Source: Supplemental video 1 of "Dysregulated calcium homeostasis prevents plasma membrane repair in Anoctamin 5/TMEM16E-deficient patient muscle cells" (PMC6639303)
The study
The authors compare immortalised myoblasts from a healthy donor with myoblasts from a muscular dystrophy (MMD3) patient carrying a homozygous ANO5 mutation. They injure the plasma membrane and examine membrane repair, the endoplasmic reticulum (ER) and cytosolic calcium.

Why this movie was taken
It is the healthy-donor example, with a patient cell filmed as its counterpart. The myoblast expresses KDEL-RFP (red), a marker of the ER lumen. It is imaged live by spinning disc confocal microscopy while a pulsed laser injures the plasma membrane focally (general protocol: 10 ms on a 1 to 5 µm² area). The injury is at the top of the frame. Single panel, one colour. The printed clock runs from 0 to about 48 s; no scale is given. The identification rests on the file caption and file order; no label in the frames names the genotype, so a mix-up with the patient movie cannot be fully excluded.

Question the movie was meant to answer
Does the ER change after a focal membrane injury, and if so how, where and how soon?

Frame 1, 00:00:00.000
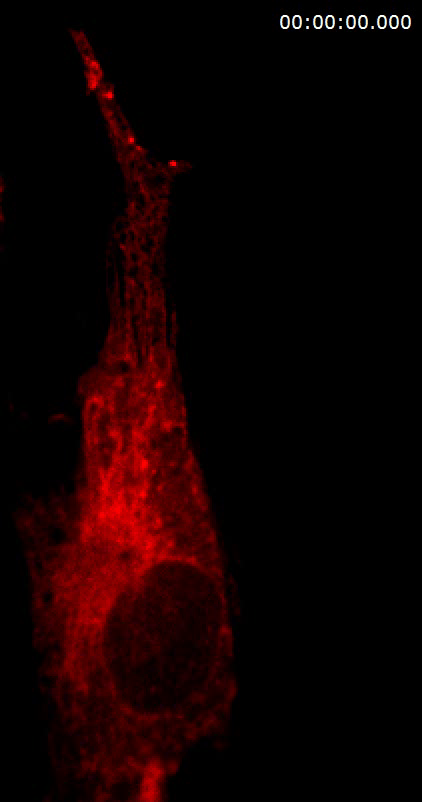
This myoblast is a muscle precursor cell whose ER forms one continuous membrane compartment, running from the nuclear envelope into the cell's processes. The ER folds and processes proteins, makes lipids and stores calcium, which SERCA pumps load from the cytosol. KDEL-RFP is retained in the lumen, so it reports where the ER lies and how it is shaped, but not calcium itself.

At the first time point the ER looks continuous and ordered. It is densest beside the nucleus, where sheets and crowded tubules probably overlap in a thick part of the cell. It outlines the dark nucleus as a thin rim, and thins into a fine mesh and lengthwise strands in the tapering process, probably aligned along microtubules. A few bright spots in the process could be local ER swellings or thicker folds. I see no clear wound response, though one frame cannot show whether the laser has already fired.

The laser will open the plasma membrane near the far end of this process. In other cells, calcium floods in through such a wound and triggers repair, but must then be cleared. ANO5, an ER-associated member of a family of calcium-activated channels and scramblases, may matter here. The movie tests whether the ER itself responds, where and how fast.

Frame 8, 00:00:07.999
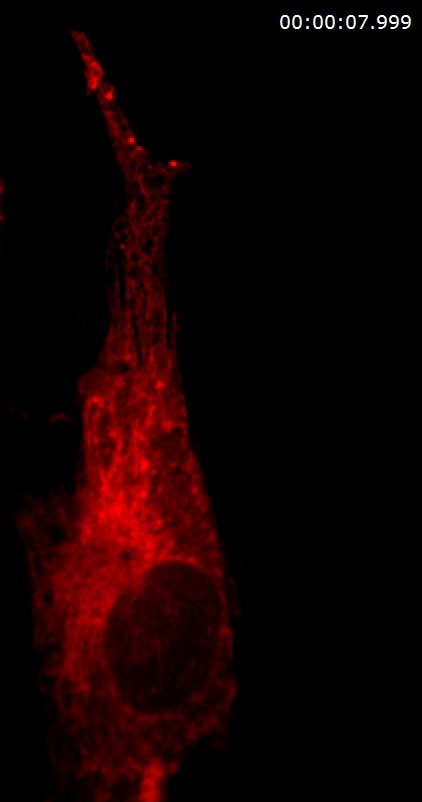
Over these eight seconds the ER keeps its resting organisation: the lumen stays continuous from the nuclear envelope to the tip of the process, with no swelling, break-up into vesicles or local loss of KDEL-RFP. The only changes are slight shifts of strands and small gaps in the crowded region above the nucleus. These are probably the ordinary remodelling of a living ER, in which motors and growing microtubules pull on tubules and organelles push between them, though small focus shifts could contribute.

The bright spots in the process hold their positions, so they are probably stable thickenings or folds rather than the start of a wound response. The process has not retracted either. Either the laser has not yet fired, or any injury has not visibly altered ER shape. Because KDEL-RFP does not report calcium, an early calcium rise could go unseen. This interval therefore serves as a baseline for the ER's shape.

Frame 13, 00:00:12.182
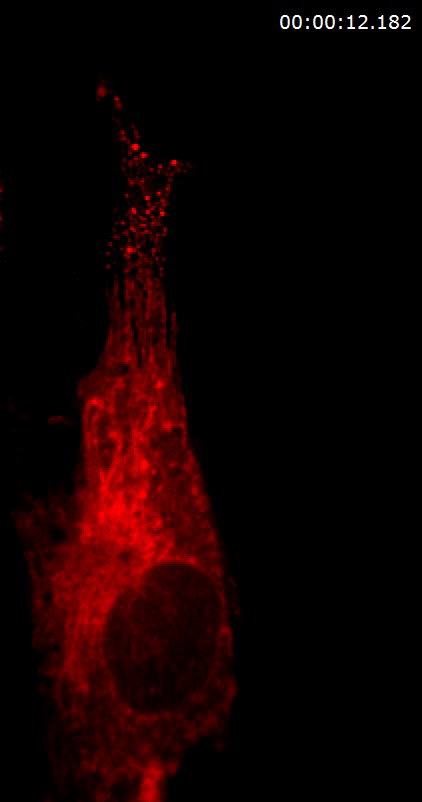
The injury has now reached the ER, in two steps. By 10.2 s the tip of the process has lost nearly all its KDEL-RFP, leaving a thin remnant, while the network behind it is still a continuous mesh. The laser therefore probably fired between 8.0 and 10.2 s, making the earlier frames a true baseline. Bleaching, destruction of the tip ER or leakage of its lumen could each explain this loss. By 12.2 s the remnant has gathered into a few bright bodies and regained a little signal, so some tip ER survived or returned to the optical section.

In the same two seconds the ER behind the wound breaks into many separate-looking bright dots, probably as tubules constrict and round up into vesicles. Their lag behind the tip loss, and their spread well beyond it, argue against direct laser damage. A signal entering through the wound is more likely: raised cytosolic calcium has been reported to fragment the ER in non-neuronal cells (reviewed in PMC2668765), though osmotic swelling could contribute. Farther toward the nucleus, strands persist and the nuclear envelope looks unchanged, so the response is graded from the wound. Very thin connections between dots could remain unresolved.

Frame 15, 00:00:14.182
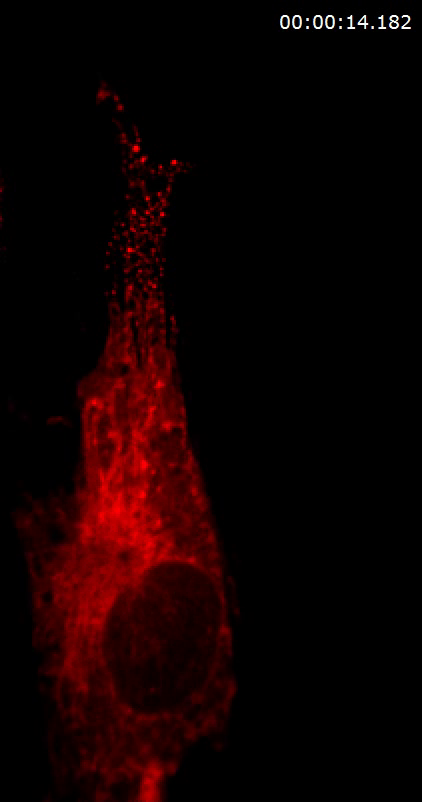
Fragmentation of the ER is still creeping toward the nucleus, but far more slowly than in the previous two seconds. At the border of the broken-up zone, strands that were still lengthwise lines now look beaded, including one along the process edge, so tubules are probably pinching into a row of swellings or separate vesicles. The new stretch is short compared with the one that broke up before it.

A slowing front fits a signal that spreads from the wound and weakens on the way, such as calcium being buffered, pumped away by SERCA and mitochondria, or cut off as the membrane reseals. KDEL-RFP cannot tell these apart, and a slow shape change lagging behind an already widespread signal would look similar.

Fragments formed earlier mostly keep their places, with no clear sign of refusion. The crowded ER above the nucleus and the nuclear envelope keep their form, showing only small shifts like those before injury, so the visible response remains confined to the process.

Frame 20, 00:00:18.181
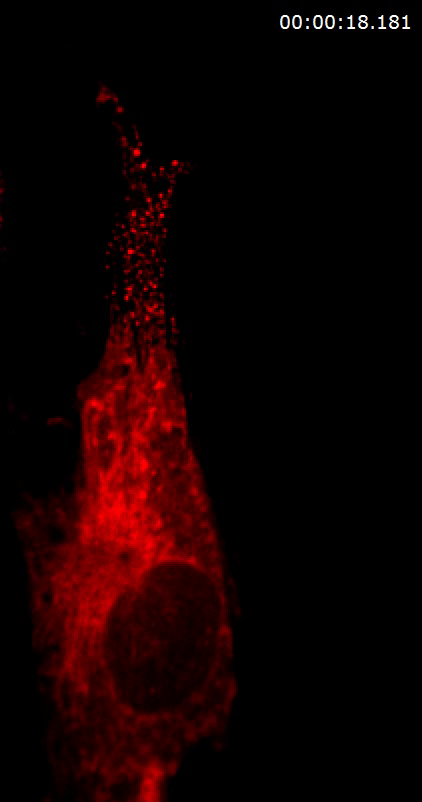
ER fragmentation continues toward the nucleus at a slow creep, now reaching the part of the process just before it widens into the cell body. Lengthwise strands that were only beaded at 14.2 s are partly dots at 16.2 s and mostly separate dots by 18.2 s, so the conversion went on through both steps. Tubules at this border therefore probably pass through a beaded stage before pinching apart, consistent with constriction and rounding up rather than instant destruction.

The wider ER just beyond keeps its strands and loops, and the nuclear envelope is unchanged. The signal may be fading with distance as calcium is buffered and pumped away, and the larger cytosol here could dilute it further. The denser ER might also resist breakage, or its fragments might be harder to resolve.

The fragments show no clear reconnection. The whole process has begun to shift toward the nucleus, most near the wound, and the front of the cell body moves slightly with it while the nucleus stays put. The damaged side of the cell is therefore probably starting to shorten, by contraction or by loss of tension at the tip.

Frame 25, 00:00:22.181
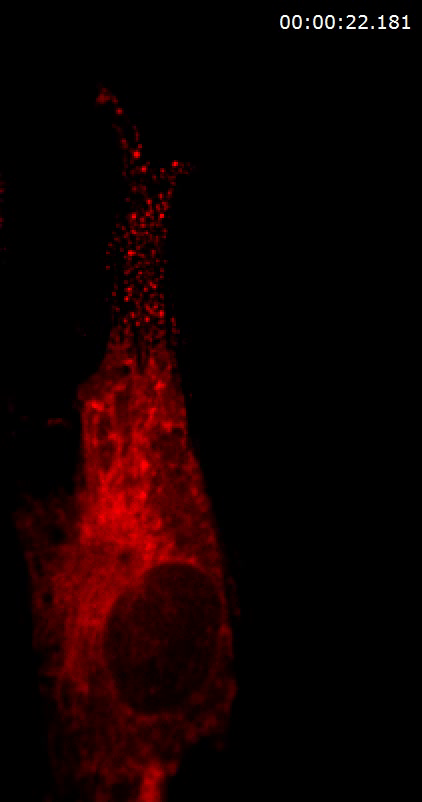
The sharp spread of ER fragmentation is slowing, but the ER at the border is still responding. Over these four seconds a few more strands in the last part of the process become dots. Where the process widens into the cell body, strands and loops can still be matched, but they are thinner and carry roughly 15% less KDEL-RFP relative to the ER around the nucleus. This softening is probably the edge of the wound response, since the cell-body ER does not dim with it. The lumen may be emptying toward the cell body, or this thinning region may be leaving the optical section. The nuclear envelope keeps its form.

A slowing about 12 to 14 s after injury suggests that the driving signal only just exceeds what breaks the ER here. If that signal is calcium, the membrane may be resealing, or buffering and uptake by SERCA and mitochondria may be catching up with the influx. A more resistant ER in the cell body would look the same.

The fragments show no visible refusion, and recovery does not follow at once. They keep their arrangement while the whole process continues to shift slowly toward the nucleus, so it is still shortening.

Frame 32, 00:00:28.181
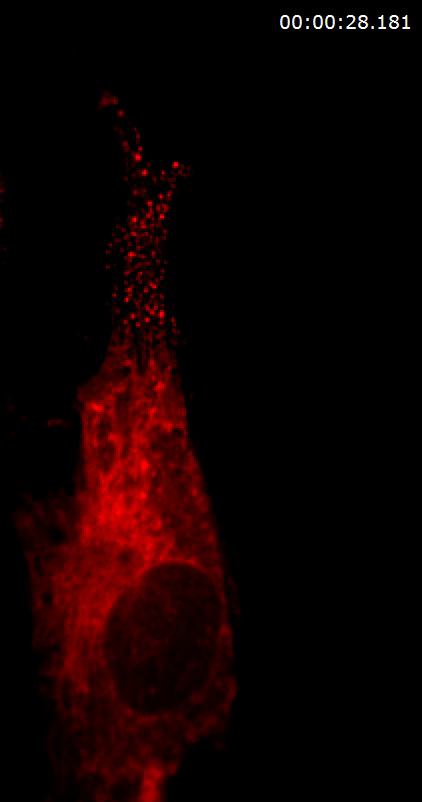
The ER now has two zones with a slowly changing boundary: vesicle-like fragments in the process and a network in the cell body. Over these six seconds the last strands of the process continue to turn into dots. The network just beyond them thins and loses KDEL-RFP, now about a third below its level before injury at the weakest point, while the front of the cell body is slightly brighter than before. The earlier softening was therefore a real, slow response and not a passing flicker. ER may be drawn back from the border into the cell body, though a change in cell thickness would look similar. The nuclear envelope persists.

The fragments stay compact and keep their brightness relative to the cell body, so they probably resealed as closed vesicles that retain KDEL-RFP rather than leaking it into the cytosol. If truly separate, they can no longer share luminal protein or stored calcium with the main ER. I see no clear refusion about 18 to 20 s after injury.

The tip remnant, the fragments and the front of the cell body all move toward the nucleus, fastest at the tip, so the wounded side of the cell is shortening as a unit.

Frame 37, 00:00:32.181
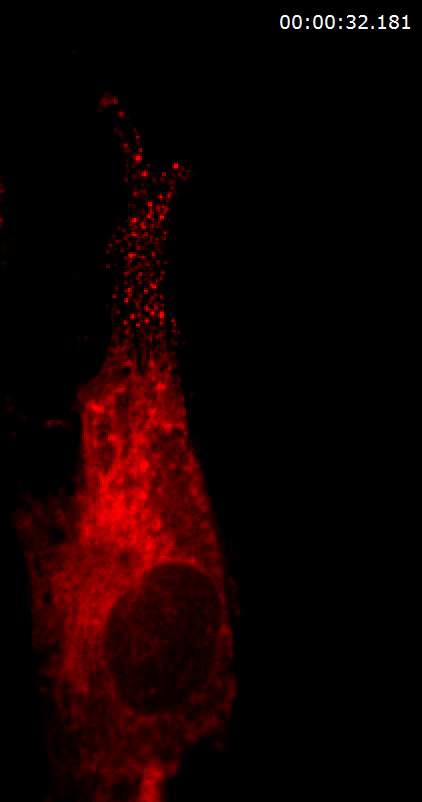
The ER changes little over these four seconds: the process still holds vesicle-like fragments and the cell body still holds a network. At the border, where the process widens, the strands thin only slightly further. The nuclear envelope and the larger gaps persist. The whole cell looks brighter in the last frame, fragments and network alike, without a change in form, so I would not read this as a response of the ER.

About 22 to 24 s after injury, the fragments keep almost the same arrangement. Freely floating vesicles would be expected to jostle and mix, so these are probably held by microtubules, actin or the crowded cytoplasm, or by connections too thin to resolve. Staying in place could make later rejoining easier, but I see no refusion yet. The shift toward the nucleus is slower than in the previous interval but has not stopped, and the tip, the fragments and the front of the cell body share it. Fragments carried along together fit a process that is shortening around them.

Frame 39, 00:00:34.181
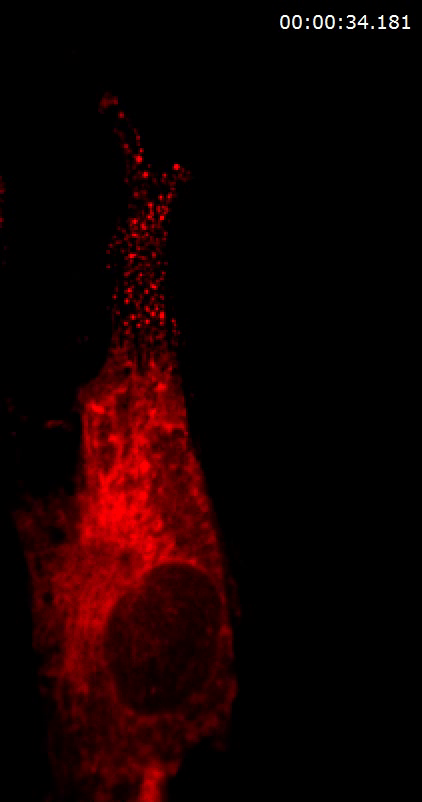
The ER did not visibly change its organisation over these two seconds, about 24 to 26 s after injury. The process still holds separate-looking fragments in nearly the same arrangement, and the thinned strands just past the border persist as a network without further breakage.

In the cell body, the loops, gaps and bright knots of the crowded ER above the nucleus can be matched one by one, and the nuclear envelope keeps its smooth outline. The whole cell again looks brighter, with fragments and network rising together, so illumination or focus explains this better than new luminal protein, which cannot be made and folded so quickly.

The crowded cell-body ER therefore still looks spared, whereas the network at the base of the process is weakened but unbroken. The process ER shows no refusion, so its recovery, if it comes, takes longer than its breakage did. The fragments and the front of the cell body together move slightly closer to the nucleus, so the slow shortening of the wounded side goes on.

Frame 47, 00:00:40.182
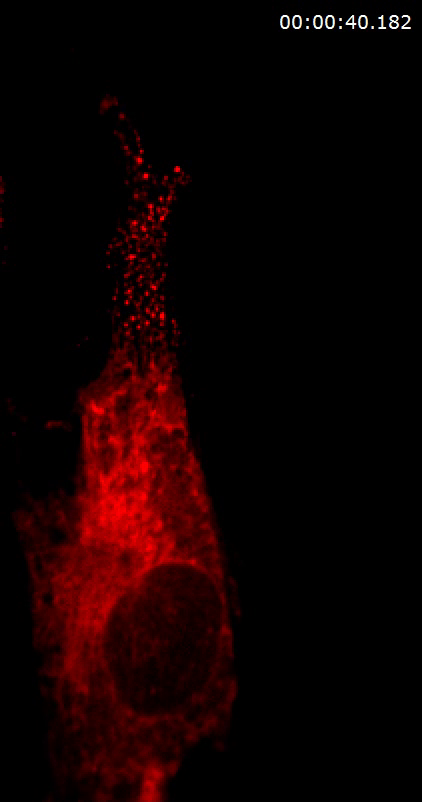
The ER keeps its two zones about 30 to 32 s after injury, while the boundary between them goes on changing slowly. In the process, the vesicle-like fragments keep nearly the same arrangement and show no tubules regrowing between them. Just past the border, the strands and loops persist but become a little thinner and sparser, with only a hint of new dots.

A wound still admitting much of the damaging signal would probably push fragmentation into the cell body, so the near-stationary limit of breakage fits a membrane that has resealed or an influx that the cell now contains. It proves neither, because KDEL-RFP reports neither membrane integrity nor calcium, and a resistant cell-body ER remains possible. The continued thinning could reflect a weak residual signal or simply ER being drawn back as the process shortens.

The fragments and the base of the process again move together toward the nucleus. In the front of the cell body, small gaps shift or open while the larger loops and the nuclear envelope stay recognisable, as ordinary remodelling or this movement would produce. The earlier brightening has eased across the whole cell without a change in form, so it was not an ER response.

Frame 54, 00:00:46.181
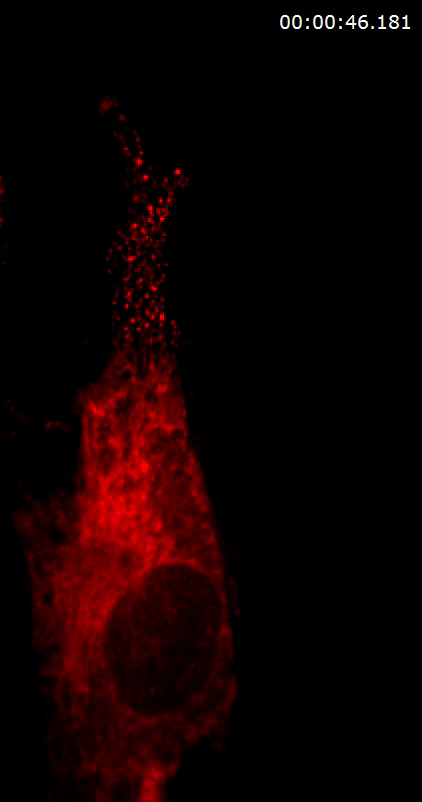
The ER keeps the same two zones over these six seconds, about 36 to 38 s after injury, with slow change at their border. The vesicle-like fragments in the process keep nearly the same pattern. The strands just beyond them thin a little more, to roughly half their signal before injury at the weakest point, and a few look more dotted. The cell as a whole looks slightly dimmer in the last frame, but fragments keep their brightness relative to the cell body, which argues against selective leakage of KDEL-RFP. The wounded side goes on shortening toward the nucleus.

The movie so far shows a local response with a fast and a slow phase: most of the breakage took about two seconds, and its limit has crept only a short way since, while the network next to it weakens. Nothing has visibly rejoined. The missing refusion could mean that fusion is simply slow: in neurons, fragmented ER rejoined at the earliest about 20 min after the stimulus was blocked (PMC2668765). Alternatively, a small residual leak might keep calcium high in the narrow process, so the near-stationary border does not show that the wound has closed. A calcium or membrane-integrity reporter would be needed to tell these apart.

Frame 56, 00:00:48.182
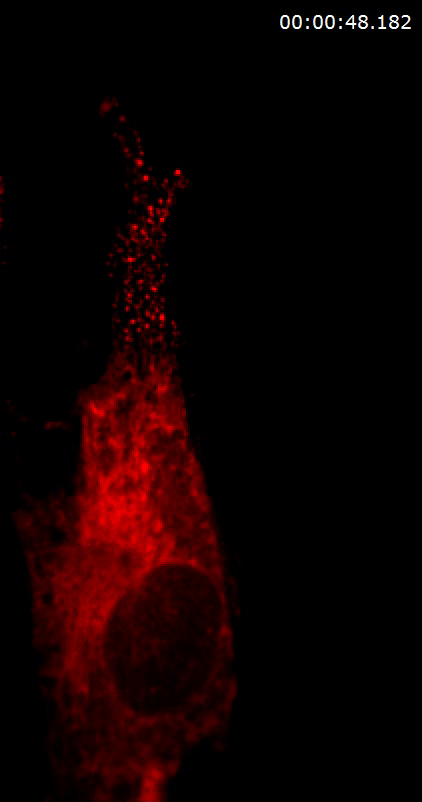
The ER keeps its organisation over these last two seconds, so the movie ends about 38 to 40 s after injury with the process still fragmented and the cell body still networked. Individual fragments, the thinned strands just past the border and the nuclear envelope can all be matched, with no tubule regrowing between fragments. The tip remnant has by now moved toward the nucleus by nearly a tenth of the nucleus's length, the base of the process by less, and the nucleus hardly at all, so the wounded side of the cell has shortened.

For this cell, the ER does respond to a focal wound: it breaks up in the injured process, mostly within about four seconds of the laser, and then thins slowly at the base of the process without breaking up the cell-body network. If this is the healthy-donor cell, as the caption indicates, normal ANO5 does not prevent ER fragmentation. Any role for ANO5 would then more likely show in how far fragmentation spreads or whether the ER recovers. Later work found that ER calcium uptake after injury is reduced without ANO5 (PMC8090859), which would fit, but one cell cannot test it; that needs more cells of both genotypes and a longer recording.

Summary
The myoblast's ER is one continuous lumen, marked by KDEL-RFP, that folds proteins and stores calcium pumped in by SERCA. Until 8.0 s it formed an intact network from the nuclear envelope into the process. By 10.2 s the wounded tip had lost most of its signal, so the laser probably fired between these times. By 12.2 s the ER behind the wound had broken into vesicle-like fragments. The break-up then slowed: strands beaded at 14.2 s became mostly separate dots by 18.2 s, and the limit of breakage neared the widening of the cell body by about 18 to 22 s. After that it crept only slightly, but the network just beyond it kept thinning, to roughly half its earlier signal by 48.2 s, while the fragments kept theirs. From soon after injury to the end, the process and the front of the cell body moved slowly toward the nucleus. Calcium entering through the wound is a likely driver of fragmentation, but was not measured. The cell body kept a network and its nuclear envelope, and no fragments visibly rejoined.

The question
Yes: the ER changes after focal injury. It loses signal at the wound, then fragments through the process but not visibly in the cell body. Most breakage occurs within about two to four seconds of the probable injury time, followed by slower spread over roughly ten seconds and slow thinning at the border to the end. The movie answers this clearly for one cell: compare 0 to 8.0 s with 10.2, 12.2 and 18.2 s, then 22.2 with 48.2 s at the base of the process. It only partly explains how, because KDEL-RFP reports ER shape, not calcium or membrane repair, and connections too thin to resolve may remain. It cannot by itself show what ANO5 contributes, and the genotype rests on the caption. In the paper's patient movie, fragmentation spreads slowly through much of the cell body, around the nucleus, which fits a role in limiting spread, but that is one cell of a different shape with a different wound site.

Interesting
1. Fragmentation nearly stops where the narrow process meets the cell body. A larger cytosolic volume may dilute the signal, or dense ER may resist breakage. The position is clear, the cause uncertain. Wounding the cell body, with a calcium sensor alongside KDEL-RFP, would help separate these.

2. The fragments keep nearly the same arrangement for over 30 s while moving together, so cytoskeleton, crowded cytoplasm or residual membrane links may hold them. I am confident of the pattern, not of their separation. Photobleaching KDEL-RFP in part of the process would test luminal continuity; depolymerising microtubules or actin would test tethering.

3. The tip remnant ends nearly a tenth of a nuclear length closer to the nucleus, the process base somewhat less far displaced, and the nucleus almost still. Before injury there was no such movement. The wounded side is therefore probably shortening through actomyosin contraction or loss of tension, and the thinning of the ER at the border may be part of this. I am confident of the movement, less of its cause. Membrane and actin markers, with myosin inhibition, would test this.

